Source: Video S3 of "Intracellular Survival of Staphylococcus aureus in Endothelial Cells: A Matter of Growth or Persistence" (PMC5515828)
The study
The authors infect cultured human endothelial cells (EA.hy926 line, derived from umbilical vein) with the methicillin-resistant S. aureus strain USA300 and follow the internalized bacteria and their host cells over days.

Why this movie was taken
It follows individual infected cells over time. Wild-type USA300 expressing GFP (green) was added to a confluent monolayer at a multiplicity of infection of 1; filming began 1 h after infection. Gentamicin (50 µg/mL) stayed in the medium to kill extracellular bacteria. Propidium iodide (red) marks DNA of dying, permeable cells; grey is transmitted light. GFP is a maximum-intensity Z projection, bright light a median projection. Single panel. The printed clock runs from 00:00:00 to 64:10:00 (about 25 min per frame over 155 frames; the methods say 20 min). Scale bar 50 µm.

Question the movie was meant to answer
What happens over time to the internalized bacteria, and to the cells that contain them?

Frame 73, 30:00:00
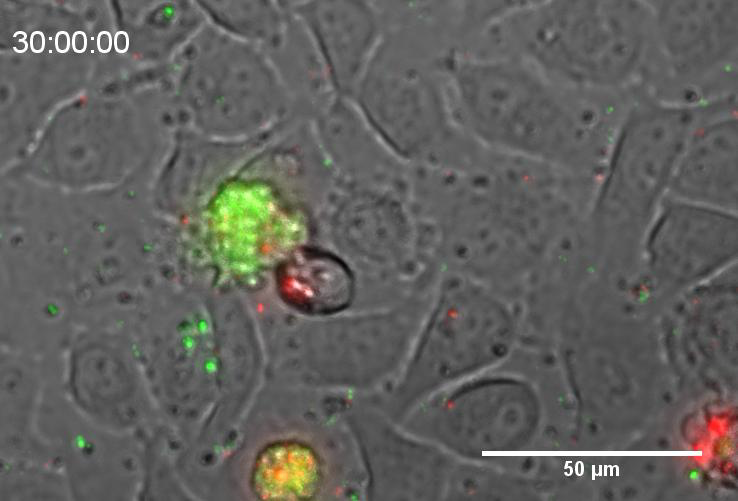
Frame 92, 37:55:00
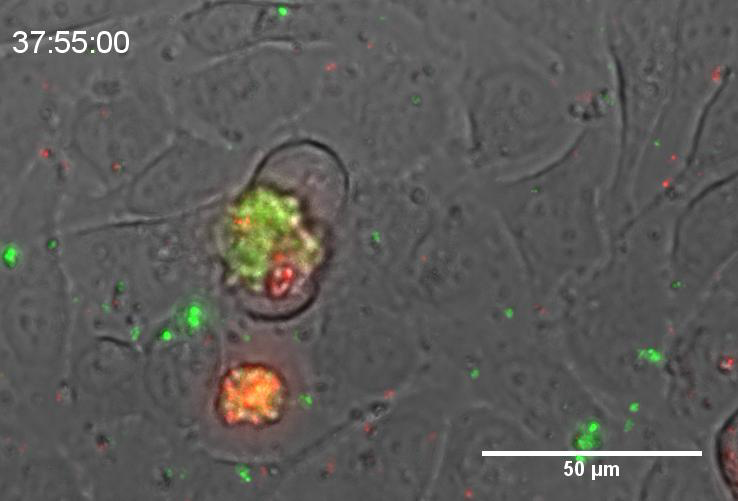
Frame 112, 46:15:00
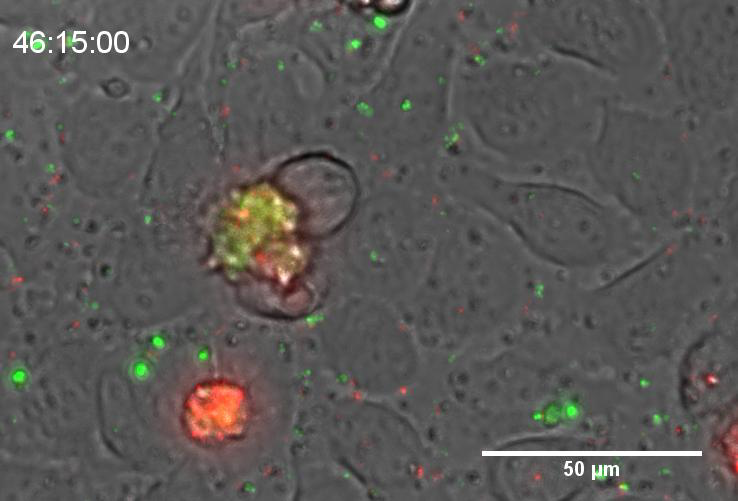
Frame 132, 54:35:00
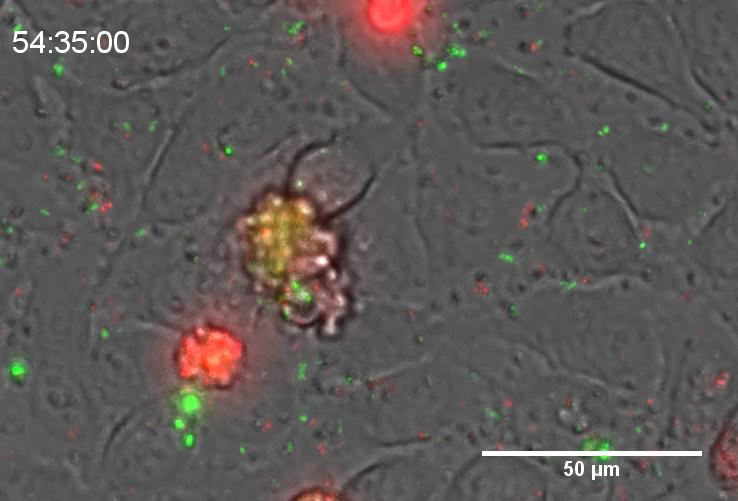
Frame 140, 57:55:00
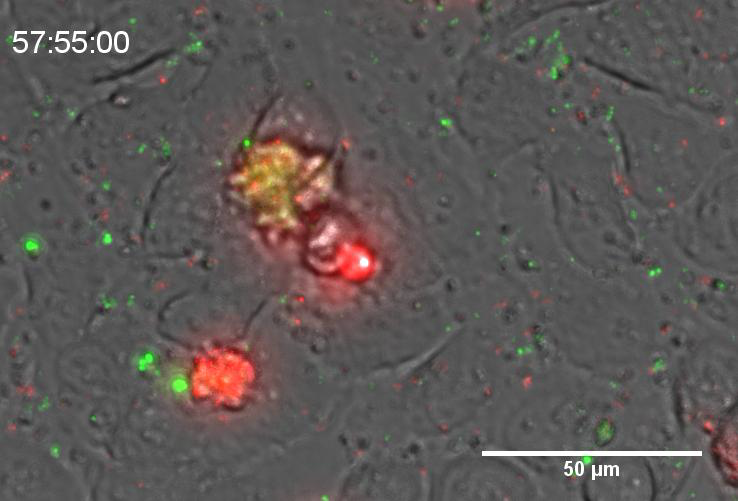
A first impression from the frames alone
Many more tiny GFP and propidium iodide specks in flat cells at late times. Seen: small GFP specks are few in the first hours and numerous across the field by about 45-55 h. Small propidium iodide specks become more numerous over the same period, often near GFP specks but mostly not coincident. No new large outgrowth appears in view. Inference: small-scale bacterial turnover (slow division balanced by killing), shedding from the old masses followed by uptake, or break-up of clumps could all do this. The GFP-only specks may be persisters and the dye-only specks killed bacteria or endocytosed DNA. Lysosomal autofluorescence, a display or focus change, and inflow from outside the crop are also possible.

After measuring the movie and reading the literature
Late bacterial specks rise, then fall
In one infected dish, tiny green and dye-positive red specks become several times more common until about 50-55 hours and then decline, and packed host cells seen bursting nearby at about 44 hours are a likely but not the only source.

What cannot be tested here comes first: no uninfected, non-GFP or mutant movie is available, all views are one wild-type well, no speck was tracked, and uptake by flat cells was not seen.

The specks themselves are real. In Video 3, GFP specks go from 6.5 to 29.0 per 10,000 µm² by 49-53 h, and PI specks from 3.2 to 30.3 by 53-57 h. Neither keeps rising; GFP is back to 15.6 after 60 h. The rise and fall appear in 3 of 3 crops. A blue control stays near zero. Sharpness-matched frames still show a doubling, but matching was possible in only 1 of 3 crops. Most PI specks lack GFP, though overlap is above chance.

Other views show one likely source. Two packed, GFP-filled host cells burst, at 44:10 and 44:35. Video 3 lies on the same field, its centre some 195 µm from the first. GFP density rises 1.7-2.3-fold in the three distance bins within 120 µm of that burst, and later in bins out to 240 µm.

Several measurements speak against bursts as the whole cause. In Video 3 the rise steepens at 40 h (39.0-41.6), before either burst, and there is no sharp step at 44 h. Bins close to the burst had already doubled by 40-42 h, and the 240-300 µm bin shows no net gain. I keep dispersal from lysed cells as the leading explanation of the 44-53 h rise at about 55%, with other release or slow division contributing.

Killing of the scattered bacteria would explain the fall, but is weaker. PI maxima follow GFP maxima in 3 of 3 crops with two detectors. A low-threshold, colour-contaminated detector reverses the order in 2 of 3 crops, and the compressed full field has PI slightly first. PI specks also step up at the burst itself, so some may arrive dead or be host debris. Density falls near the first burst but stays high near the second.

The paper shows the burst in Fig 3A and reports release, later loss of GFP and declining CFU. It does not count specks. The nearest published result is cycles of lysis and reuptake in macrophages (PMC4778410). What is left as new is small: counts and a local step in one endothelial well.

The file Video5.AVI, captioned as the mutant, appears to be the longer wild-type recording.

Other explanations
1) Local division balanced by killing, about 20% as main cause and plausible before 44 h. For: slow rise from about 8 h, bend at 40 h. Against: steps at burst sites; CFU per well falls from day 1 to day 3 (Fig 4B), though CFU does not count dead but green bacteria. Needs a growth-dilution reporter; cannot be run.
2) Shedding from the two old masses, about 10% as main cause. For: higher GFP density near masses at 50-54 h. Against: this reverses after 58 h, and the rise occurs in Videos 2 and 4 and the whole field.
3) Focus, display or codec, about 10% as main cause. For: late frames are sharper, GFP and PI step together at the burst, matching was possible in 1 of 3 crops. Against: blue control, matched frames in Video 3, later fall, visible scattering.
4) Autofluorescent lysosomes: unlikely for GFP as counts fall. Host DNA or debris for PI, about 40% as a large contributor: most PI specks lack GFP, PI rises from about 17 h, host nuclei die nearby. PI cannot separate host from bacterial DNA.
5) Unseen release before 44 h or out of frame: open; the automatic burst search was too noisy either way.

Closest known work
PMC5515828 (source, opened): same burst and release, later fewer GFP and more DNA-only bacteria. 
PMC4778410 (opened, passages), nearest: S. aureus-filled macrophages lyse at 24-72 h and released bacteria are taken up by other macrophages. Same kind of process and times; different host, and reuptake shown there but not here.
PMC8156000 (opened, passages): persistence in endothelial cells over 48 h, then re-emergence; no speck counts in the passages read.
PMC8043190 (opened, passages): endothelial persistence, lysostaphin every two days against released bacteria.
PMC7773986 (opened, passages): cites rounds of internalisation and escape; HeLa.
PMC7198484 (abstract only): non-dividing intracellular persisters under antibiotic.
Left as new: only the counted rise and fall of specks, and the local step around a burst, in one endothelial well.

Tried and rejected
Low-threshold colour detector: its blue false positives rose too, so threshold 25 was used; its results against the PI lag are still reported. First crop registrations gave spurious scales or positions; solved with the upper part of the crop. Grey level at specks as a granule test: not interpretable in composite colour. Automatic burst search: too many false drops. Video 5 as mutant control: rejected. Speck tracking: not attempted at 25 min spacing. All 40 calls were used, so no further test could be run for this revision.

